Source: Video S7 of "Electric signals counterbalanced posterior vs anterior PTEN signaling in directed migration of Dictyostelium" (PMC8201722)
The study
The authors apply direct current electric fields to Dictyostelium cells of different genetic backgrounds, film them, and test what the phosphatase PTEN and its signalling partners do in migration under the field. Cells are starved and pulsed with cAMP for 5 h before the experiments.

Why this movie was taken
It is the basic recording of myosin II in cells exposed to a field, to be compared with drug-treated and pten-null cells in other movies. Cells express myosin II-GFP (grey, brighter where there is more of it); from the text and file order they are wild type without latrunculin, and the field is 10 V/cm. Single panel, fluorescence microscopy. The printed arrow runs from + (anode, left) to - (cathode, right). The methods give 20 s per frame; no clock or scale bar is printed, and whether the field is already on in the first frame is not stated.

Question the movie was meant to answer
Where is myosin II in these cells during exposure to the field, does its distribution change over time, and how do the cells move?

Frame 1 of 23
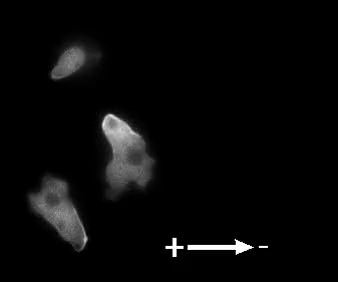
These are starved, cAMP-pulsed Dictyostelium amoebae, which crawl by pushing out an actin-driven front while myosin II contracts the rear. In other work, myosin II assembles into bipolar filaments in the cortex of the back and sides, where it retracts the tail and suppresses stray pseudopods; heavy-chain phosphorylation disassembles the filaments, and the front stays poor in them. PTEN, also found at the sides and rear of migrating cells, helps keep front signalling local (PMC3199247). The experiment asks whether a field can reorient this front-rear machinery.

All three cells are already polarised, but not along one shared axis. The middle cell concentrates myosin II-GFP in the cortex of its narrow tail, while its broad, lobed front, dim in myosin, lies roughly perpendicular to the field. The lower cell carries a cortical myosin line along one flank into its tapered end, which points partly toward the cathode, so its front probably faces the anode. The upper cell has a thin myosin rim at its anode-side end and a faint extension toward the cathode. The large round dark area in each of the two lower cells is probably the nucleus, which excludes myosin; the smaller one in the middle cell's tail may be a vacuole. Such mixed headings would fit a field that has only just begun to steer the cells, but starved amoebae also turn by themselves, and the polarity arrow already printed here shows direction, not onset.

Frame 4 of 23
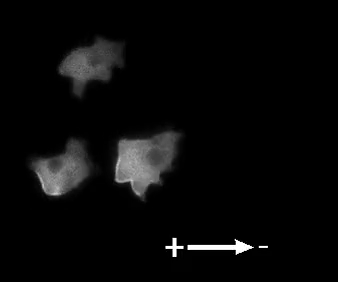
Over about 60 s the middle and lower cells turn toward the cathode by re-siting their rears rather than swinging around as fixed bodies. In the middle cell, cortical myosin II spreads from the old tail down the whole anode-facing flank within 20-40 s, then fades from the tail tip. The old front lobes shrink, with myosin now lining the anode-side edge of the last one, so former front cortex takes on a rear-like, probably contractile state, while a myosin-poor pseudopod grows cathodeward. Filaments are probably disassembling at the old site and assembling from the cytosolic pool at the new one, though cortical flow could contribute.

The lower cell pulls in its tail, loses the cathode-side myosin line and gains one along its anode-side flank and base; a cathode-side pseudopod grows, but its anode-side lobe persists. The upper cell, already facing the cathode, broadens its front as its rear rim dims, and sends out a side pseudopod. The shift fits a field acting on the cells; in other work wild-type cells bias their movement without detectable lag and take up to 10 min to reach full directedness (PMC6679393). Without a field-off period, spontaneous turning cannot be excluded.

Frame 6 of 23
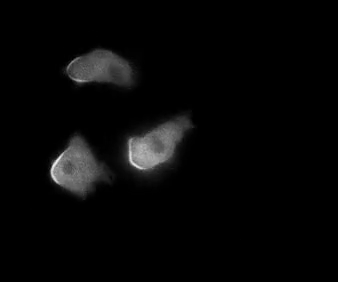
All three cells now share one polarity: each has a single myosin II-rich rear facing the anode and a myosin-poor leading side toward the cathode. The lower cell makes the largest change. Its anode-side lobe persists for 20 s while the flank myosin dims, then is gone 20 s later, replaced by a rounded, bright cortical crescent, and its nucleus shifts cathodeward. It still has several competing protrusions, so its rear is settled before its front.

The upper cell regains its rear rim as its side pseudopod withdraws, and the middle cell absorbs its last old front lobe, with myosin lining that site. Their angular rear outlines become smooth and convex, as expected if filaments assemble, tense the cortex and pull adhesions free. Tension may in turn recruit more myosin, as in aspirated Dictyostelium cells, but 20 s sampling cannot separate cause from effect. The rears advance cathodeward, though the middle cell's front still points obliquely.

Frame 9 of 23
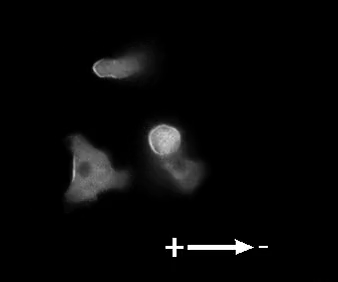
The middle cell abandons its oblique front and rebuilds on another side. Over 40 s it draws that front in and its body rounds up, while myosin II spreads from the rear crescent to an almost complete cortical rim, weakest toward a dim new lobe. Local contraction is probably squeezing cytoplasm, and perhaps the nucleus (a dark disc now lies there), into this myosin-poor lobe; a second cell emerging from beneath remains possible.

The lower cell's rear crescent flattens, then shortens to a slightly concave line strung between two myosin-poor corners, as if anchored lateral lobes resist its pull, so convexity was temporary. Its rear and nucleus still advance cathodeward, but most of the nucleus's movement falls in the first 20 s, so the cell is slowing. The upper cell narrows and advances, keeping its rear rim and adding myosin along one flank; its blurred front may be lifted off the substrate.

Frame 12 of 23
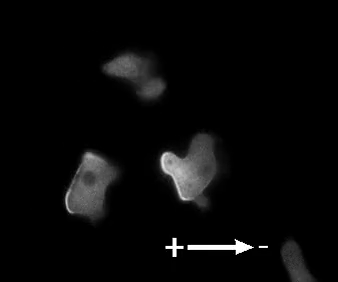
The middle cell empties its contracted body into the new lobe and keeps the remnant as its tail. The myosin-rimmed ball shrinks to a knob within 40 s while the lobe spreads and carries the probable nucleus cathodeward; their continuous cytoplasm makes a hidden second cell unlikely. Myosin II then lines the new body's anode-facing flank, first as a thin line, then as a thick band from the knob around the lower corner, which had been a myosin-poor protrusion. Contraction probably drives the transfer, with new filaments stabilising this longer rear. The main front arm still points across the field.

The lower cell stalls and remodels its stretched rear. The myosin line thins while the lower lobe spreads across the field and slightly anodeward, and the upper lobe briefly shows as a dim round bulge outside the line, perhaps a bleb. By 60 s the upper lobe has retracted, the lower one has rounded, and myosin brightens at both former corners. The nucleus barely advances and the cathode-side front pulls back, so the cell gains little ground.

The upper cell's rear advances but its rim vanishes as it blurs, so disassembly and defocus cannot be separated; from its blurred front it extends a new lobe across the field. An entering cell extends a myosin-poor tip across the field and slightly anodeward, so cathodal alignment is not universal.

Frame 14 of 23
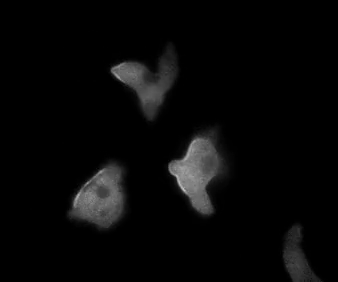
The cells keep myosin II on their anode-facing sides while their fronts compete across the field, so rear position is more consistent than front direction. In the middle cell, myosin spreads within 20 s along the anode-facing edge and tip of its upper arm, so this former front gains a rear-like, probably contractile cortex. The knob shrinks and dims, while the myosin-poor protrusion beside the lower corner grows into a broad lobe, probably fed by displaced cytoplasm.

The lower cell bows its rear into a crescent, then straightens it; myosin leaves the lower rear corner, where a small anodeward protrusion appears. Its nucleus now advances obliquely toward the cathode, ending the stall.

The upper cell's rear rim returns as focus sharpens, so its earlier loss was probably largely defocus. It adds a second myosin-poor arm opposite the first, so its front forks across the field. The entering cell's tip keeps extending across the field and bends slightly cathodeward.

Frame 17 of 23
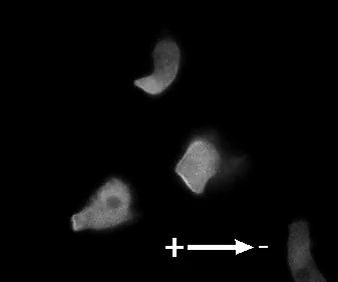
The middle and upper cells resolve competition between fronts by turning the losing arm into rear. In the middle cell, myosin II extends along the lower arm's anode-facing flank, then caps its tip as the arm shortens. It absorbs the knob and extends a faint, blurred protrusion cathodeward, probably myosin-poor and partly off the substrate. The upper cell lines its lower arm with myosin within 40 s and withdraws it, while the probable nucleus enters the surviving arm. That arm still points across the field, so choosing one front does not guarantee cathodal alignment.

The lower cell swaps its broad rear for a narrow tail: the flank crescent fades, and the small anodeward protrusion gains a myosin cap as the body moves cathodeward. The tail interior is briefly dim, perhaps because it is thin or holds a vacuole, then refills. Filaments probably assemble where the rear still adheres, aiding release.

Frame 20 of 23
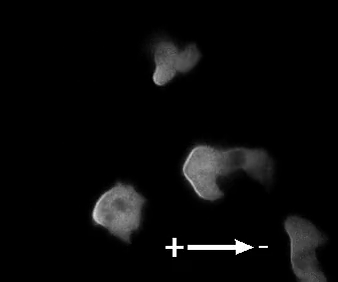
All four cells now carry cortical myosin II on the anode side while extending toward the cathode, mostly through new side protrusions rather than by bending existing fronts. In the middle cell, a continuous myosin II line covers both anode-facing flanks as the cathodal arm lengthens and sharpens; a dark disc, probably the nucleus, appears at its neck and enters it by 60 s. This commits the cell body to that arm, though the shortened lower arm persists and regrows a small myosin-poor tip hooked cathodeward, so front competition is not quite over.

The upper cell shortens its myosin-capped rear and sprouts a cathode-side lobe within 40 s, probably from above the substrate since it first appears blurred. The entering cell gains myosin along its anode-facing flank, then bulges opposite it.

The lower cell's tail crumples, then collapses into a bright cap within 40 s, and the myosin spreads into a crescent. Its rear advances about three times as far as the nucleus, as expected if adhesions suddenly release.

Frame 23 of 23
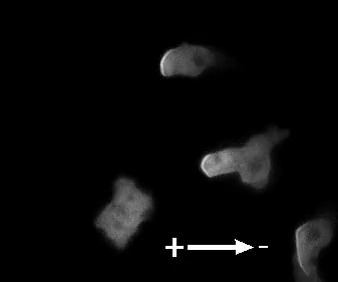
Three cells consolidate rears facing the anode, while the lower cell loses its own. The middle cell keeps its lower arm for 20 s, then withdraws it within the next 20 s, as myosin II gathers from the long flank into a short, bright cap. Contraction there probably drives cytoplasm into the cathodal body, which now holds the probable nucleus but splits into two myosin-poor lobes.

The upper cell merges its fork into one cathode-pointing axis: a line, then a thick crescent, of myosin forms behind, and the probable nucleus moves from near the rear toward the front. The entering cell's flank line strengthens as its nucleus enters the cathode-side bulge.

The lower cell's crescent shrinks to a faint streak within 40 s and is gone by 60 s; its flank turns concave between myosin-poor corners, one pointing anodeward, and its advance stops. Filaments probably disassembled: the outline stays as sharp as when earlier crescents were visible, so defocus alone does not easily explain the loss, although the nucleus is harder to see. Anode-side myosin is thus a recurrent bias, repeatedly rebuilt rather than fixed, and it accompanies uneven cathodal migration; without a field-off control, the field's causal role stays unproven here.

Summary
Starved Dictyostelium amoebae advance myosin-poor fronts, while cortical myosin II probably contracts and withdraws the opposite side. At 0 s the three cells are polarised on different axes. By 60 s the middle and lower cells have moved their myosin-rich cortex to the anode side, where the upper cell's already was, and by 100 s each has a clear anode-facing rear. From 160 to 220 s the middle cell rounds up, empties into a new lobe and keeps the remnant as a myosin-rimmed knob. The lower cell stalls with a stretched rear, then forms a narrow tail by 320 s. The fronts stay less orderly, with arms competing across the field until some gain myosin and withdraw. By 440 s the upper and middle cells have clear anode-side rears, the entering cell has an anode-side flank line, and the lower cell has lost its crescent. The upper and middle cells travel about one and a half to two body lengths cathodeward and the lower about one.

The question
The movie answers this partly. Myosin II is mostly cytosolic, with a bright cortical band usually on anode-facing rears and flanks and little at the fronts. It changes over time: mixed positions (frame 1) become anode-side crescents (frame 6), which shift, become caps or lines (frames 12 and 17), and can disappear (lower cell, frame 23). The three tracked cells make sideways detours, yet their net paths run almost straight along the field to the cathode. Few cells and no field-off period mean the field's causal role remains unproven. The polarity arrow flashes on and off throughout (frames 1-4, 9-12, 17-20, 23), so it gives direction and cannot date field onset. In the companion latrunculin recordings, rounded cells lack a lasting anode-side band; in one cell it is visible about 240 s after washout, before the cell moves off cathodeward. The asymmetry thus probably needs dynamic actin.

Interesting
1. The rear is more orderly than the front. Anode-side myosin is in place while several fronts still compete (frames 6-14), so the field might bias contractility as well as protrusion. Guidance cues differ here: cAMP starts Dictyostelium migration by front protrusion, whereas a repellent analogue first recruits myosin II to the rear (PMC5863766). Confidence is moderate, since few cells were seen. Test by filming myosin II and an F-actin or PIP3 reporter together every 1-2 s through field onset and reversal.

2. Former fronts become rears. Losing arms gain myosin and withdraw (frames 14-23), so contraction may settle front competition. The sequence is fairly clear, but the cause is not. Test with myosin II-null and non-phosphorylatable 3xAla heavy-chain cells, measuring arm lifetime in the field.

3. Rear myosin may respond to tension. It lines stretched edges and caps tails, then fades after a rear collapses (lower cell, frames 17-23), which would fit recruitment by load and disassembly after release. Confidence is low: tension was not measured, the stretched rear line thinned rather than brightened in frames 10-11, and interphase Dictyostelium cells are less mechanoresponsive than dividing ones (PMC12863306). Test with micropipette aspiration or altered substrate adhesion, using TIRF and a volume marker.

